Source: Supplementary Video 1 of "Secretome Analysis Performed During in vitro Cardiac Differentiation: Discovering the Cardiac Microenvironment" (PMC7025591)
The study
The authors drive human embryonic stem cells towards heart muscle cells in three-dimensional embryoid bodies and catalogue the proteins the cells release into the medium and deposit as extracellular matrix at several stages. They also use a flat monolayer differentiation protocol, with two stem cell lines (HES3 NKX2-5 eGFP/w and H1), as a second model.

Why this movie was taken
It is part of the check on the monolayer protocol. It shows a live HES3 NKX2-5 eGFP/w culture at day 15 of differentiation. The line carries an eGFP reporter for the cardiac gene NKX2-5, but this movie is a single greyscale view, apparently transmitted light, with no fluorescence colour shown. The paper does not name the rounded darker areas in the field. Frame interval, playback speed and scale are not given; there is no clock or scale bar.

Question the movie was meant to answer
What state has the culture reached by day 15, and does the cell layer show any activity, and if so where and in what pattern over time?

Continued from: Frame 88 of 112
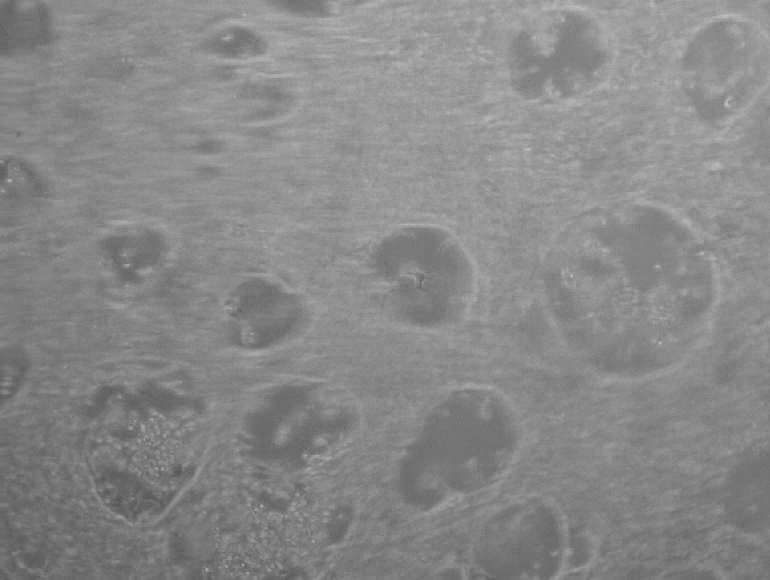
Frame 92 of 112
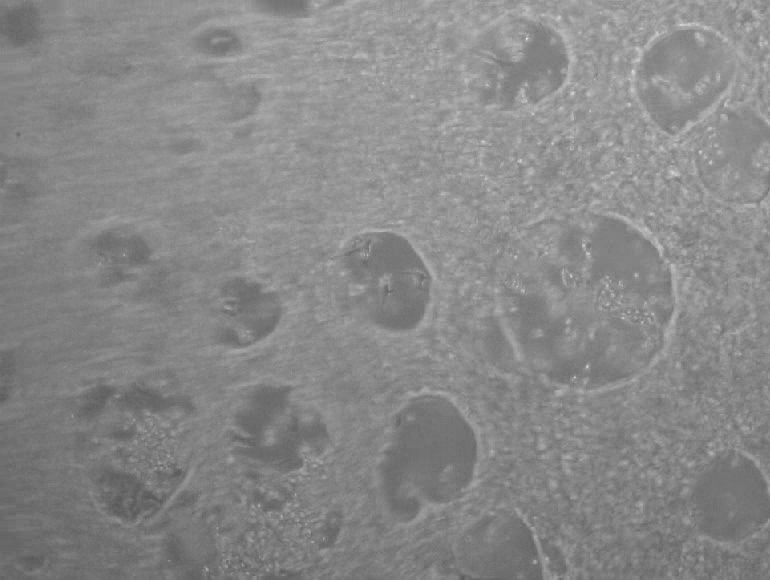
The sixth beat turns around and moves into relaxation, and the sheet's compression can be followed as it passes leftward. Right-hand tissue swings back first, leftward and slightly downward, while left-hand cells are still finishing their rightward travel and look sharp near their turning point. The central opening and the one below it narrow as their right rims come in and their left rims barely move. By this frame both have partly widened again, and it is the central opening's left-hand neighbour that is narrowed. Right-hand cells are granular and slow, while the left is smeared by its own return.

A squeeze that moves on fits either a shortening wave through coupled cells or a mechanical recoil passing through compliant tissue; motion alone cannot decide. This phase comes about 15 frames after its counterpart in the fifth beat, so the rhythm holds.

As the left rim retreats, the covered specks and their joining edge reappear in place, further favouring a fixed thread or debris.

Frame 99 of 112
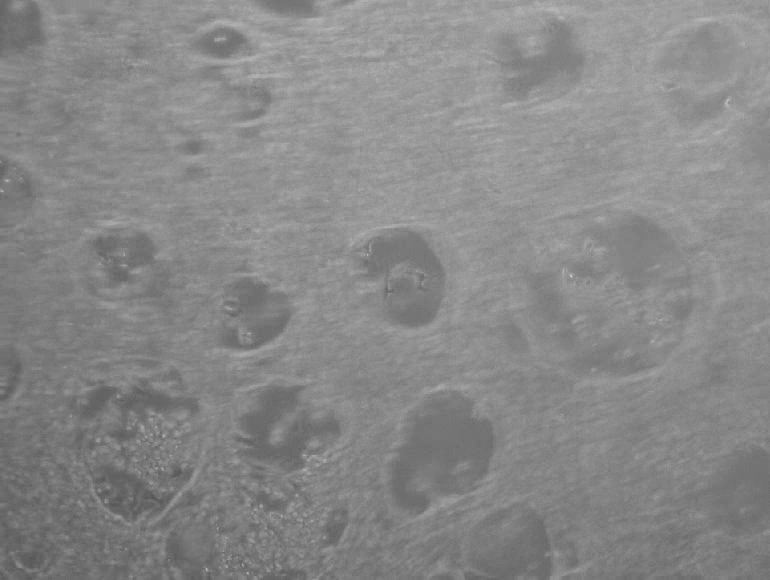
The sheet finishes its sixth relaxation and starts a seventh contraction, again strongest on the right. Left-hand cells end their return and turn granular while right-hand tissue is already creeping rightward, so the still point again crosses the sheet and the layer does not pause as a whole. The creep then gathers speed. By this frame the centre and right are smeared along an upward-sloping path, left-hand openings have shifted about half as far, and the lower-left corner stays crisp. The opening below the central one widens as its right rim outruns its left.

The pull is caught earlier in its course here than in the sixth beat: the openings have covered only about half of their full travel. The whole field matches frame 23, five beats earlier, almost opening for opening, which gives about 15 frames per beat. The rhythm has therefore stayed regular across these beats, as expected when one stable source drives a coupled sheet.

In the large opening, one speck cluster stays sharp and fixed while a neighbouring granule patch smears away, again separating dish-attached material from material that moves with the beating sheet.

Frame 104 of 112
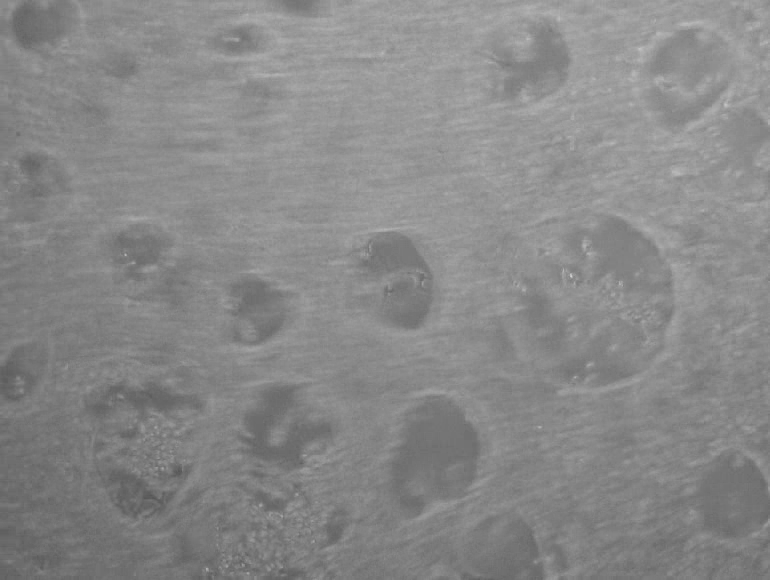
The seventh beat turns around and enters its return stroke, with the right leading once more. The outward pull first peaks, widening the central opening and the one below it; right-hand tissue then swings leftward past its earlier position, while far-left openings are still being carried rightward. By this frame the far-right cells look granular as they slow, and the centre and left are smeared.

The middle of the sheet is squeezed between these opposing motions: the central opening and the one below it narrow because their right rims come in further than their left, and the left-hand neighbour also loses its stretched outline. Active shortening here and recoil reaching the left late both remain possible.

This phase closely resembles frame 28, five beats earlier, again giving about 15 frames per beat, so both the rhythm and the order of movement are preserved.

In the large opening, a granule patch has shifted leftward and sharpened while a nearby speck stays fixed, again suggesting tethering of the patch to the sheet.

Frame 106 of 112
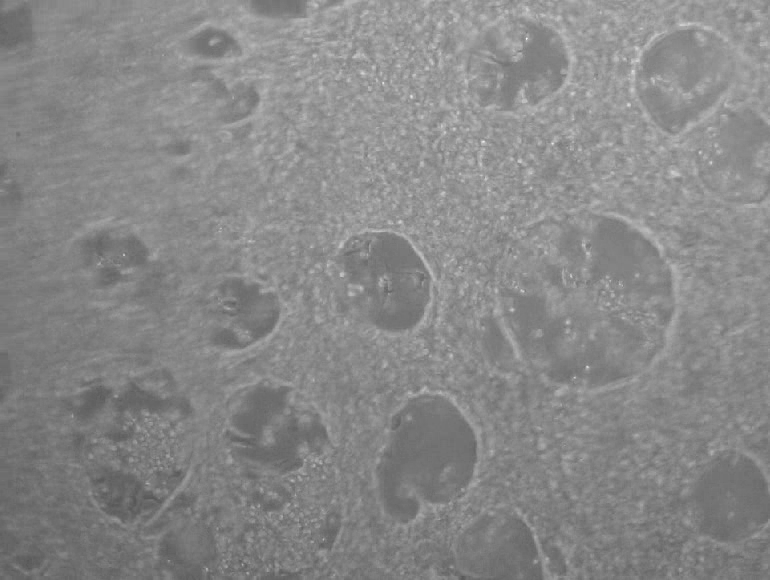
The seventh beat is relaxing on the right while the left half is still finishing its fast return, so the right-to-left order holds again. Right-hand cells have turned granular and their opening rims barely move, whereas left-hand cells are smeared and openings at the far left edge are carried partly out of view.

Travel increases steadily toward the left, so the tissue between is being re-lengthened: the central opening and the one below it widen because their left rims move away further than their right rims. This fits release of the squeeze as cross-bridges detach, although a late pull from beyond the left would look similar. The left-hand openings also drop slightly, so the oblique path is not confined to the right, as I had suggested.

This phase matches frame 31, five beats earlier, in which the right had likewise settled before the left, so the order of relaxation has not changed over the recording.

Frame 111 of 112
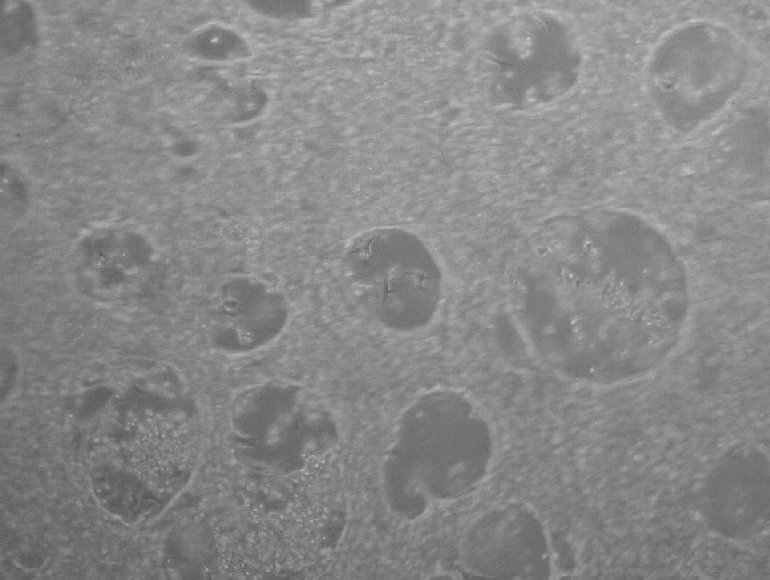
The sheet finishes its seventh relaxation and starts an eighth pull as the recording ends, so this day-15 culture is still beating spontaneously. Left-hand cells settle and turn granular while right-hand tissue is already heading rightward along a slightly upward slope. By this frame the movement has reached the left, where openings have shifted less, so the right leads again. The opening below the central one widens as its right rim outruns its left, showing local stretch early in the pull.

The pull is still in its slow opening phase. It resembles frame 37, five beats earlier, again giving about 15 frames per beat, which favours a stable, coupled beating pathway, although motion cannot locate the pacemaker or identify the NKX2-5-expressing cells.

The recording holds only five or six distinct images per beat, but they fall at different points of different beats, and together they show the same course each time: a slow creep that carries the right side through nearly half its travel, then a much faster surge. The two speeds are therefore real. Whether they reflect slow re-lengthening followed by contraction, or a weak and then a strong pull, remains open.

In the central opening, the specks and joining thread stay fixed as the right rim slides away, again suggesting dish-attached material.

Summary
This day-15 layer behaves as one mechanically coupled, spontaneously contracting sheet. In other cardiac cultures, calcium-triggered sarcomere shortening drives such beating and gap junctions spread the excitation; neither is visible here. Seven push-and-return cycles occur, and an eighth pull is in its slow opening phase at frame 111. The right side is at or near its furthest rightward point around frames 9, 26, 40, 57, 71-73, 88 and 102, and has swung back around 14, 31, 46, 63, 77, 92 and 106. The rhythm is very regular at about 15 frames per beat; real time is unknown, and only five or six distinct images cover each beat.

Each beat has a slow rightward creep, a surge about three times faster, and a fast return. The right leads the creep, surge and return, and the left follows, by about a tenth of the beat in the surge and about a sixth in the return. The upper left finally travels as far as the right, so much of the motion is the upper sheet being carried bodily. Local strain comes from the lag: openings widen as their right rims advance, narrow when the right turns back while the left still travels (frames 28 and 60), then widen slightly as the left returns (frames 31 and 106). No moment of rest is shared by the whole sheet: as the left ends its return, the right is already creeping. Which cells actively shorten and which are pulled remains unresolved.

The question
The movie answers partly. It clearly shows activity: by day 15 the culture is a dense layer that moves repeatedly across almost the whole field, as expected of functional heart muscle. Frames 9, 14 and 23 establish pull, return and repeat; frames 28 and 104, five beats apart, show nearly the same configuration. Frames 28, 60 and 92 show the right-to-left order, and frame 111 shows that beating persists. Movement is weakest in the lower-left granular areas. The companion recording of an H1 monolayer at the same day also beats as a sheet, but stays almost still for most of each cycle.

It does not show the beating rate in real time, the pacemaker's position, electrical activation, the proportion of NKX2-5-expressing cells, or how mature they are.

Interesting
1. A squeeze passes from right to left through the sheet in each return (clearest at frames 28 and 92), and the slow creep leaves no shared rest. These could follow electrical conduction, slow relaxation running into the next beat, or recoil through compliant tissue. I am confident of the lag and the two speeds, unsure of their cause; in other sheets the order of movement did not necessarily follow that of excitation (PMC7511828), and regions with identical action potentials moved differently on rigid dishes (PMC9299844). Voltage and calcium imaging alongside motion, with and without a contraction inhibitor such as blebbistatin, would separate conduction from mechanics.

2. The sheet slides over fixed specks, and a fixed line between two of them, inside the openings; the central opening's rim covers and uncovers them (frames 57, 77, 88 and 92). The layer may be partly detached from the dish, with the openings being true gaps. I am fairly confident about the sliding, less so about the gaps. Confocal z-stacks, dish-bound beads and adhesion or matrix staining would test this.

3. Granular clusters at the lower left move only about a quarter as far as the rim of the opening around them (frames 28 and 57). They could be dish-attached cells, non-muscle cells or dying debris. I am confident of the reduced motion, not of their identity. NKX2-5 eGFP, troponin and viability staining would help.

